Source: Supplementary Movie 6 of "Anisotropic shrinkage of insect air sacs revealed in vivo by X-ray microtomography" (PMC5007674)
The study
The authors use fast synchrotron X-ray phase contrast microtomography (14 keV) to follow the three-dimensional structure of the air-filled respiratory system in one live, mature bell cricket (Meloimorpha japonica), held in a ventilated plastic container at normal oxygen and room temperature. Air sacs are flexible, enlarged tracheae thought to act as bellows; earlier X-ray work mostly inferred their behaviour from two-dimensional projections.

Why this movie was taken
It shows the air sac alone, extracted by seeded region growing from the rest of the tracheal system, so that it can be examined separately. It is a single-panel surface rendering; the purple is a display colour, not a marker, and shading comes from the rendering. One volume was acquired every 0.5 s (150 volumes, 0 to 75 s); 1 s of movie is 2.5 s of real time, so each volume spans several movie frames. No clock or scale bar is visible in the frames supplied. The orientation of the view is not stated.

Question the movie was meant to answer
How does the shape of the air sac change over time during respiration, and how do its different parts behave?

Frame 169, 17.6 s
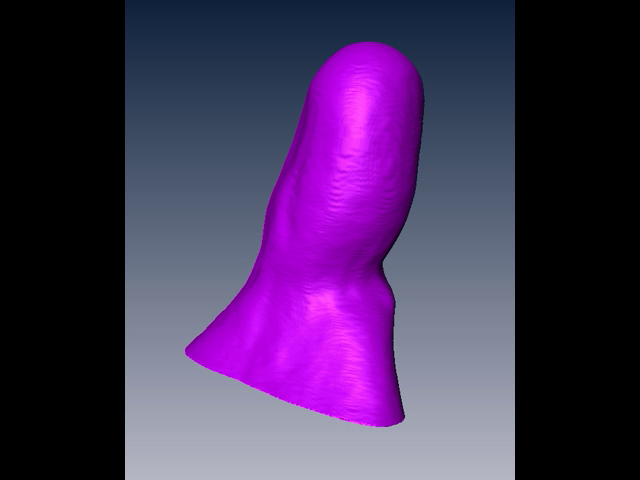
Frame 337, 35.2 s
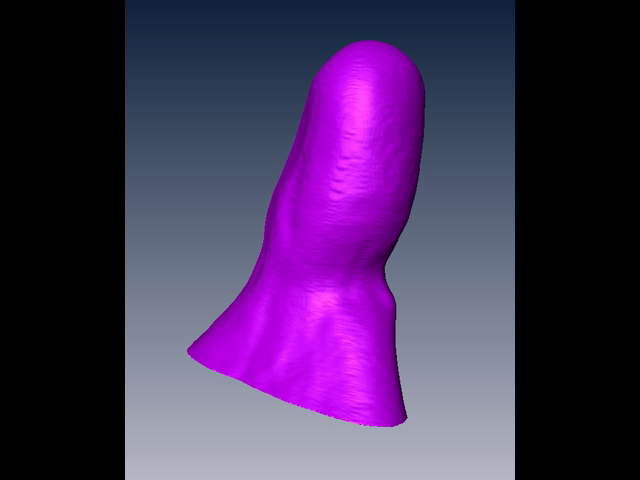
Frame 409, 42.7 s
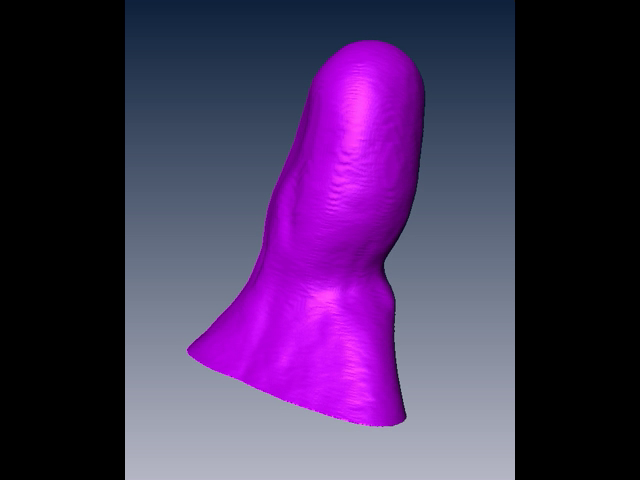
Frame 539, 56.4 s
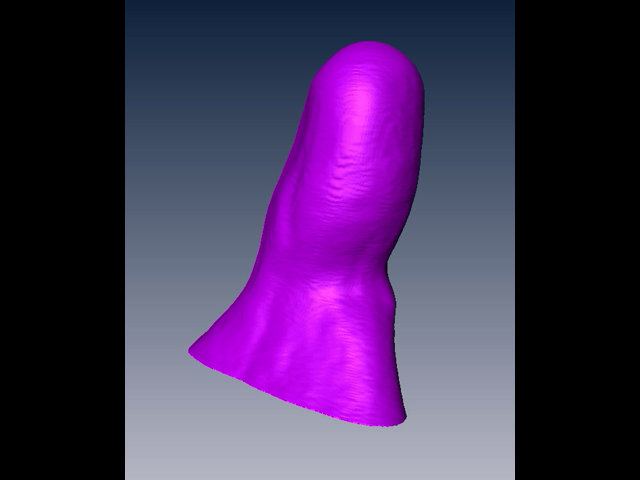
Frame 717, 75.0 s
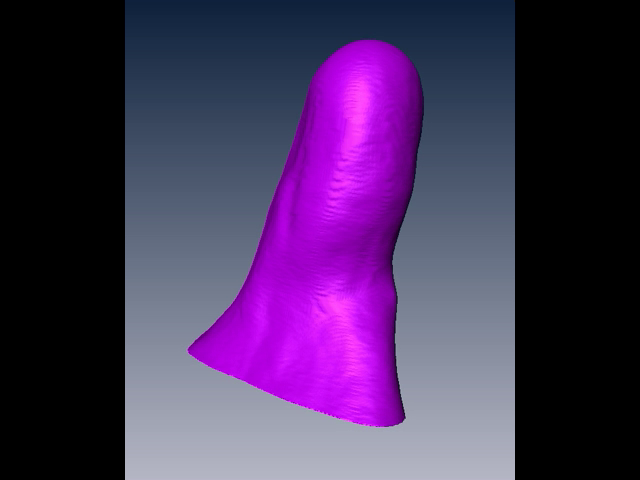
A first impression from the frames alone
In a stroke the dent relocates up the lobe while the old waist opens. Seen: at 36.3 and 47.1 s the notch sits higher on the flank, the neck is wide and the side bulge is nearly flattened. In the kymograph a dark spot appears lobeward of the usual waist at about 14, 25, 36, 47, 61 and 74 s, and near 14-15 s and 25-26 s it appears to slide back to the waist as the pinch returns or resumes. Inference: a uniform rise in haemolymph pressure should not widen neck and flare while narrowing the lobe. One indenting neighbour sliding along the sac, for instance as the abdomen telescopes, could explain both lobe narrowing and neck opening without two separate squeezers. This competes with the pressure-pulse reading in my notes. Against it, the opposite flank also draws in during strokes, and trapped air pushed from lobe to neck could also widen the neck.

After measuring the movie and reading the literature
Cricket air-sac dent shifts without clearly sliding
In all seven brief strokes recorded in one cricket, the dent in this air-filled sac appears nearer the tip while two opposite sides of the upper part move inward and a sharp corner forms at the neck, which fits several local forces better than one object sliding along the sac, although no force was seen directly.

The sac has a rounded lobe, an indented waist and a flared base. The first reader saw its dent move up the lobe during brief strokes. That shift is real in 7 of 7 strokes, by 10-45 image rows, for one or two volumes. The statement that the old waist opens is only partly right. In the outline, the rows at and below the waist widen in 5 of 5 strokes printed, and the map agrees for the other two. In the true cross-section at slice 110, opening is clear in 3 of 7, slight in 2, and absent in 2.

The proposed cause, one neighbour sliding along the sac, could not be tested directly, since the supplied slices do not follow tissue along the axis. The indirect evidence is against it. At slice 180 two opposite faces of the lobe move inward in 7 of 7 strokes, which one sliding dent does not predict. At slice 110 a sharp corner appears in 7 of 7 strokes and in no volume between them; that part of the wall moves outward in 6 of 7, and stays still at 14 s while its neighbours move in. A fixed stroke shape fits better than a shifted dent in 12 of 14 volumes, but this is weak, because a dent that always slid to the same place would give the same result.

I therefore favour several local forces at fixed places: a two-sided squeeze of the lobe with a strip of neck held or pulled outward. The movements are seen; the muscle or tether is inferred. A uniform pressure pulse is disfavoured but not excluded as a contribution: trachea 1 dips with the strokes, and one trachea beside the sac lost 4-5% of its area in two strokes. A travelling constriction has the expected lag in only 2 of 7 strokes.

The source paper plots the opposite-signed changes (Fig. 3a) and describes the corner at 25 s (Fig. 4a). What is left as new is that shift, squeeze and corner recur together in every stroke of this one animal.

A wider reading is that the sac is gas-filled foregut. It is midline and blunt, with tissue between its tip and the head, and X-ray work shows beetle crops being squeezed. But the wall-like rim is seen in only part of the circumference at slice 290 and hardly at slice 110. I give it 30%. Following the lumen forward and backward in the full volumes would decide.

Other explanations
1. One neighbour sliding along the sac (first reader): about 12%. For: notch shift 7 of 7; the shifted dent beats no shift in 14 of 14 stroke volumes. Against: opposite faces of the lobe move in 7 of 7, and the neck corner forms 7 of 7. Untested: axial tissue motion.
2. Uniform haemolymph pressure pulse alone: about 7%. For: trachea 1 dips with the strokes (Fig. 2b); one trachea beside the sac at slice 180 loses about 5% at 14 s and 4% at 74 s. Against: neck rows widen while the lobe narrows (5 of 5 printed); the other tracheae measured in slices 180 and 290 change by about 2% or less.
3. Air moved from lobe to neck: about 50% as a contribution, 12% as the whole. For: slice 110 opens clearly in 3 of 7. Against: it shrinks in 2 of 7 while the corner still forms.
4. Travelling constriction: about 30%, overlapping with the best reading. For: slice 290 is at its minimum 0.5 s after slice 180 at 47 and 61 s (2 of 7). Against: same volume at 25 s, slightly ahead at 3 s, little tip narrowing at 14, 36 and 74 s (5 of 7 do not show the lag).
5. Rendering or reconstruction artefact: under 3%; the same strokes appear in 3 of 3 unsegmented movies at fixed angles and exceed the 1-2 px alternation between volumes.

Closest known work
Nearest, opened: PMC5007674 (source). Same data; it reports regional, non-uniform shrinkage and the outward corner at 25 s. Left as new: notch shift 7 of 7, corner 7 of 7, opposite-face squeeze 7 of 7, and their coincidence. PMC1831761 (passages opened): beetle tracheae collapse and reinflate in 1 s with a bubble moving in the oesophagus, and a beetle crop is squeezed forward and settles back; other insects, 2D. PMC3429060 (passages opened): locust foregut nerves reach crop wall and gut dilator muscles, foregut pumps air at the moult; no imaging of an intact adult. Abstracts only, not opened: PMC11418177, PMC3061581, PMC3852832.

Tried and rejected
Fixed-shape against translated-dent fit: kept only as weak evidence, as it cannot exclude a dent sliding to the same place each time. Tracheal tracking in slices 180 and 290: mostly about 1 px, but up to 2-3 px at 14 and 74 s, where alternate-volume jitter is included; in slice 110 objects merged or were lost and are not used. Optical flow inside the lumen ignored. Clean travelling wave rejected as general (2 of 7). First edge script failed on memory. Searches for gas in the adult cricket crop, or a reinterpretation of this sac, found nothing relevant in the open papers.

